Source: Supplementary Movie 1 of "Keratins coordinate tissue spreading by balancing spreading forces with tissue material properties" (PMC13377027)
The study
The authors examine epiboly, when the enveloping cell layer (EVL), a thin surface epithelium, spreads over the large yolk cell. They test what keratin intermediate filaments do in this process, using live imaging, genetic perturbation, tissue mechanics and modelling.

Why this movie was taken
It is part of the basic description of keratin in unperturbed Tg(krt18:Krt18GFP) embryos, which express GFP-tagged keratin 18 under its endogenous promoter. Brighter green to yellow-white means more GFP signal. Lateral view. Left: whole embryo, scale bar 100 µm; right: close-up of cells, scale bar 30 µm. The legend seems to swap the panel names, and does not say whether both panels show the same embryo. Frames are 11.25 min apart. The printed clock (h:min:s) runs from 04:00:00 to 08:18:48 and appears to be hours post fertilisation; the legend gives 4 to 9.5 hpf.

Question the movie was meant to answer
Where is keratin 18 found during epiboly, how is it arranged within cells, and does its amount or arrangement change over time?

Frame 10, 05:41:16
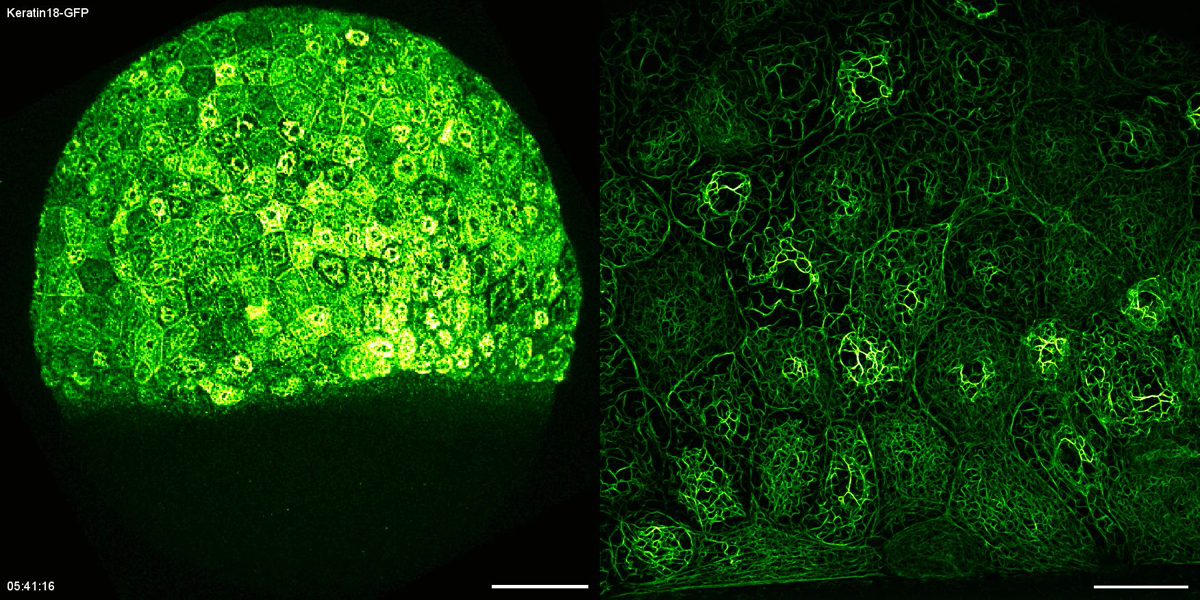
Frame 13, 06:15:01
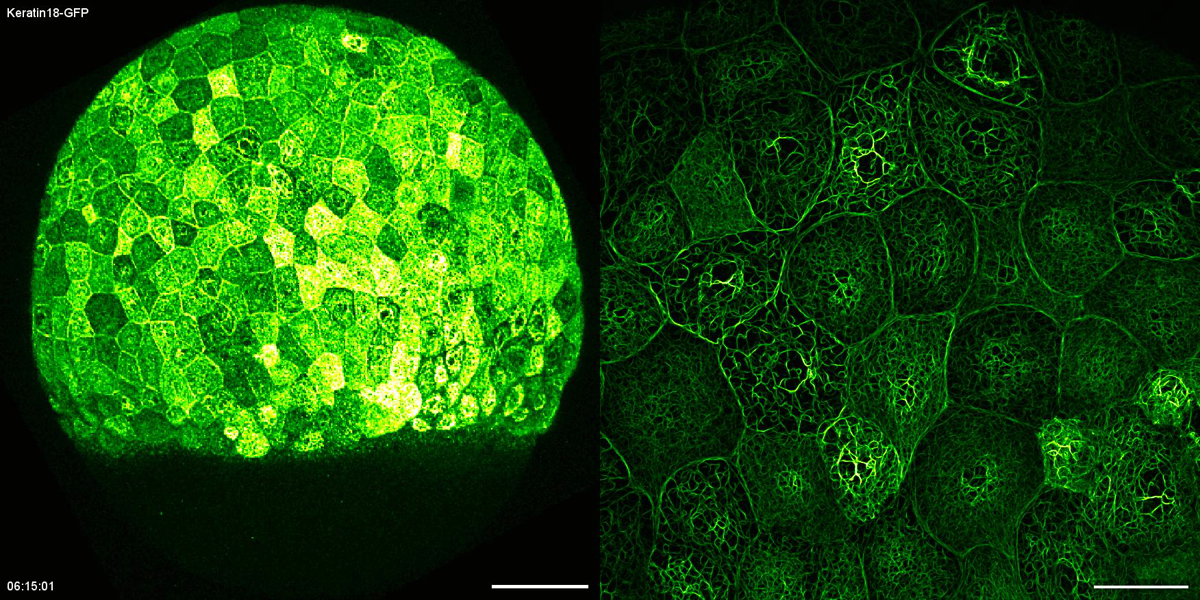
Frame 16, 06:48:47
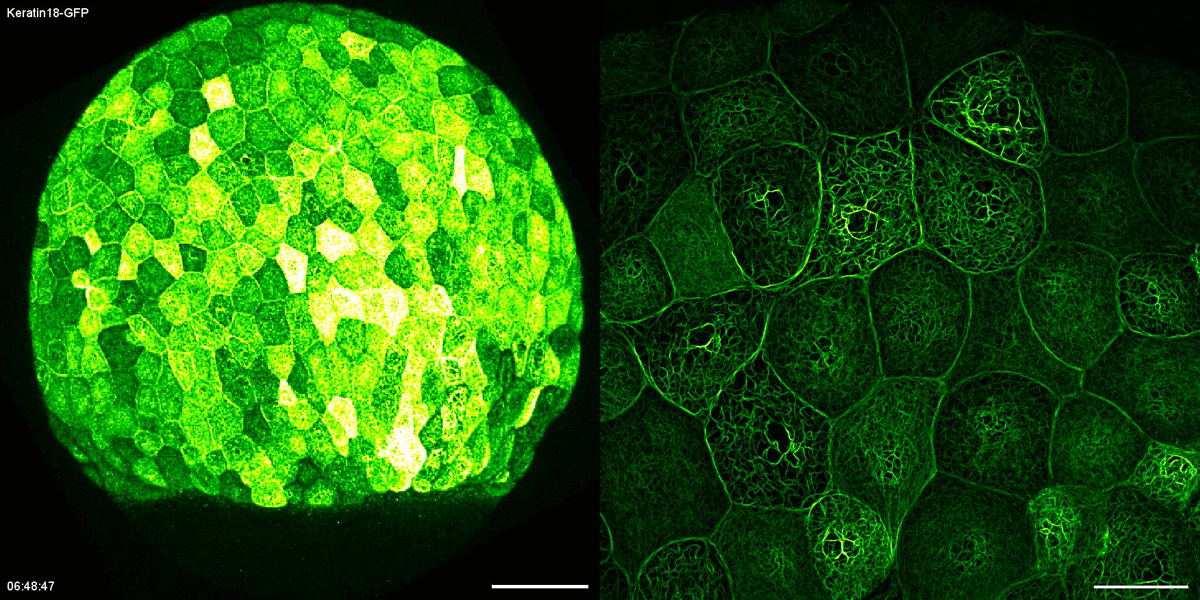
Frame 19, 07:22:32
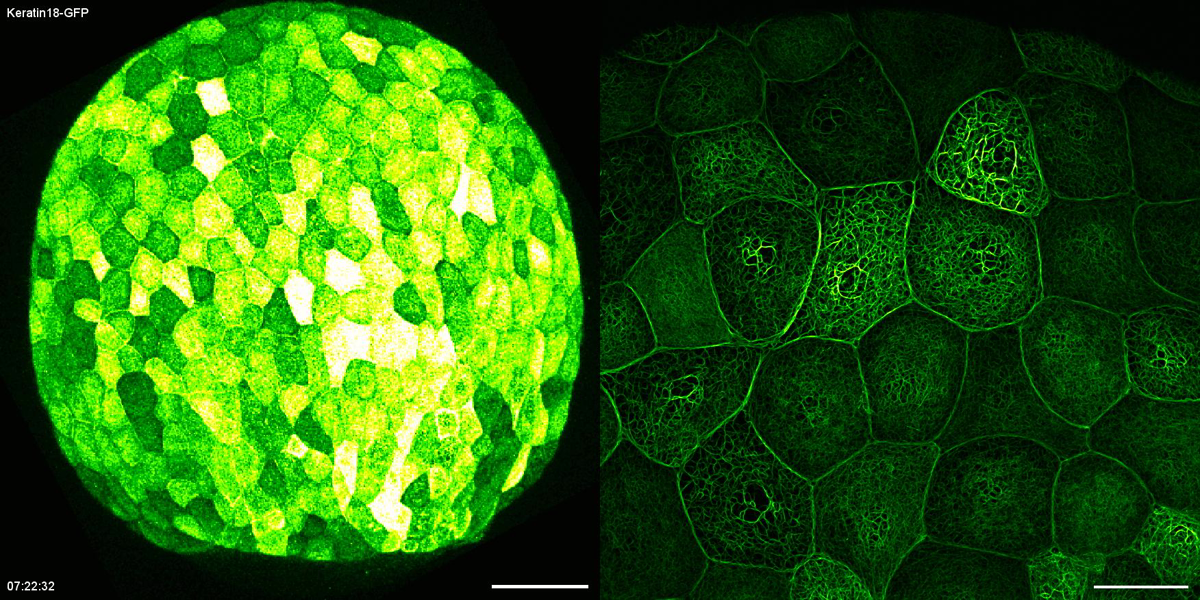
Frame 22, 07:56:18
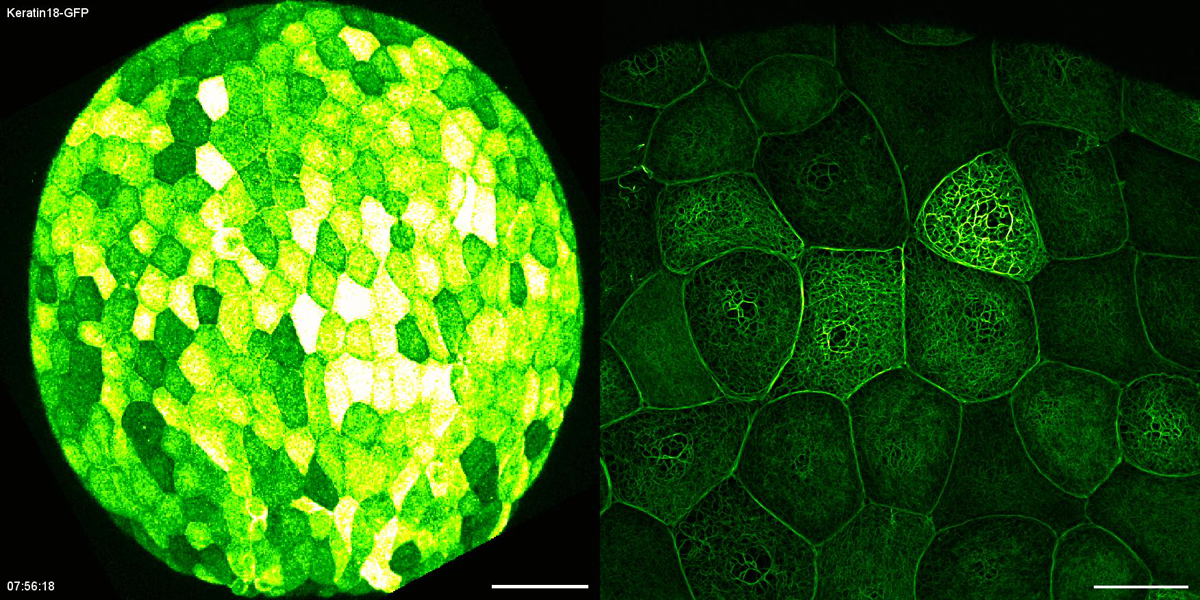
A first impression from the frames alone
Keratin-rich EVL cells tend to be small with pointed corners and straight or concave sides, while several keratin-poor neighbours are larger and bulge outward. Seen: from about 05:41 many of the brightest cells are compact polygons with drawn-out corners, while several dark cells beside them are larger and rounder. In the close-up, the meshed four-sided cell keeps sharp corners and slightly concave sides between rounder neighbours. Established: border curvature depends on pressure and tension differences between neighbours. Inference: keratin level may covary with a cell's mechanical state, for example higher contractility or resistance to spreading. Alternatively, a small apical area may simply concentrate the same amount of keratin. The notes mention small apical area but not border curvature.

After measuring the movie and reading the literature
Keratin level does not clearly predict border curvature
In the surface layer of a zebrafish embryo some keratin-bright cells do have pointed corners and hollow sides, but with cell borders drawn from a separate actin marker in one other embryo, keratin level showed no reliable link to which cell bulges and at most a weak link to smaller cell size.

Tests the claim needs: independent borders in the same embryo, and tension or myosin. Neither can be run, since the main movie carries only keratin. The closest available test, Utrophin borders in Movie 8's control embryo, did not support the claim.

The enveloping layer shows a strong keratin mosaic. The first reader thought bright cells were small with hollow sides and several dim neighbours large and bulging, perhaps reflecting mechanical state.

The named example is real. In the close-up the four-sided meshed cell is net concave at frame 24 between convex neighbours, although the left neighbour is not larger. The rule fails around it: 2 of the 4 brightest interior cells are concave, and so are 2 of the 4 dimmest, including the largest. Over 14 interior cells and 24 borders, keratin difference and bulge are uncorrelated (rho 0.01); frame 18 gives 0.31, p=0.32.

For the whole embryo I hand-seeded 72 and 85 cells on flow-registered averages. Around frame 16 the result favoured the reader (rho -0.31); around frame 22 it did not (+0.12). Both depend on how a border is defined: about -0.3 at both times with gradient plus bright keratin ridges, -0.10 and -0.08 with gradient alone, and +0.06 and +0.08 with gradient plus dark ridges. Keratin is both signal and border cue, so this movie cannot decide.

In Movie 8's control, with Utrophin borders, rho ranged from -0.13 to +0.26 over 11 frames of one embryo, reaching p<0.05 in two frames with opposite signs. After controlling for area it was zero or slightly negative in 10 of 11 frames, so a weak effect in the reader's direction remains possible. The measure does find that smaller cells tend to bulge into larger ones, but only weakly in frames 8-10. Redrawing the same cells from keratin moved rho by 0.11 to 0.23, showing the bias.

Size: brighter cells were smaller in 10 of 11 of those frames, significantly in three, with rho -0.29 to +0.08. Signal differs about threefold, so dilution is at most a small contribution (inference). The trend vanishes with keratin-drawn borders and is inconsistent in the main movie and in the other Movie 8 panels.

The paper reports heterogeneous keratin with a proposed mechanical origin and plots it against mean area over time. I found no per-cell curvature analysis in what I read; Figs 3, 4, 5 and 7 were not opened. The nearest opened paper, on rab25 mutants, describes larger EVL cells with curved junctions and small round ones.

Conclusion: some cells look as described, but the general rule and its mechanical reading are not supported. Mechanism is untested.

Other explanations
1. Keratin-rich cells are more contractile or resist spreading. For: individual cells such as the four-sided one; small negative partial rho in 10 of 11 Movie 8 control frames; frame-16 result with bright-ridge borders. Against: 2 of the 4 dimmest close-up cells are as concave; no reliable relation with independent borders. No tension or myosin data, so the mechanism is untested. About 10%.
2. Dilution: a smaller apical area concentrates the same keratin. For: keratin-area rho negative in 10 of 11 Movie 8 control frames. Against: p<0.05 in only 3; keratin signal differs about threefold (90th/10th percentile 2.6-3.8) while median area of the extreme fifths differs 0.75-1.22-fold; the trend disappears when the same cells are redrawn from keratin (-0.07 to +0.02), and the main movie gave +0.26 around frame 22. Fold values are approximate because the colour scale is non-linear. Minor contributor; about 10% as the main cause.
3. Real, but limited to this embryo or to about 6.4-7.2 hpf. For: rho about -0.3 around frames 15-18 with bright-ridge borders. Against: the same criterion gives -0.32 around frame 22 and other criteria give about zero at either time. About 5%.

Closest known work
PMC8034978 (opened at passages): in rab25-mutant EVL, cells with enlarged apices tended to have more curved junctions and cells with reduced apices tended to be round; linked to failed cytokinesis and reduced actomyosin. Same tissue and a similar size-curvature relation; it differs in being mutant and, in the passages read, without keratin. PMC13377027 (source, opened at passages): same tissue and reporter, keratin heterogeneity given a mechanical origin, no curvature analysis in what I read. PMC13139408 (search hit, not opened): EVL deformation model. Four searches returned no title or opening on keratin level against border curvature. Left as new: nothing established.

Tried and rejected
Over-segmented and discarded: gradient watershed on single frames and the first Utrophin segmentation. Automatic segmentation of the averages gave rho -0.41 to -0.53 around frame 16 but contained fragments inside dark cells; the same run gave 0.00 to +0.20 around frame 22. Hand seeding gave -0.31 and +0.12, then shown to depend on the border criterion. Single-window averages: bright-ridge borders -0.14 (frame 13), -0.27 (15), -0.27 and -0.22 (18); dark-ridge borders +0.10 (20), -0.04 (23). Close-up including cut-off cells: +0.33 (p=0.06) at frame 24, +0.27 (p=0.16) at frame 18, against the reader. Movie 8 krt8-morphant and rescue panels: mostly near zero; nominal positives at morphant frame 13 (+0.20) and rescue frame 11 (+0.15), and keratin-area rho +0.37 (morphant frame 5) and +0.28 (rescue frame 4), against the small-and-bright trend. Saturation in the left panel grows (red-channel values at or above 250: 9.8% by frame 24), so ranks were used.

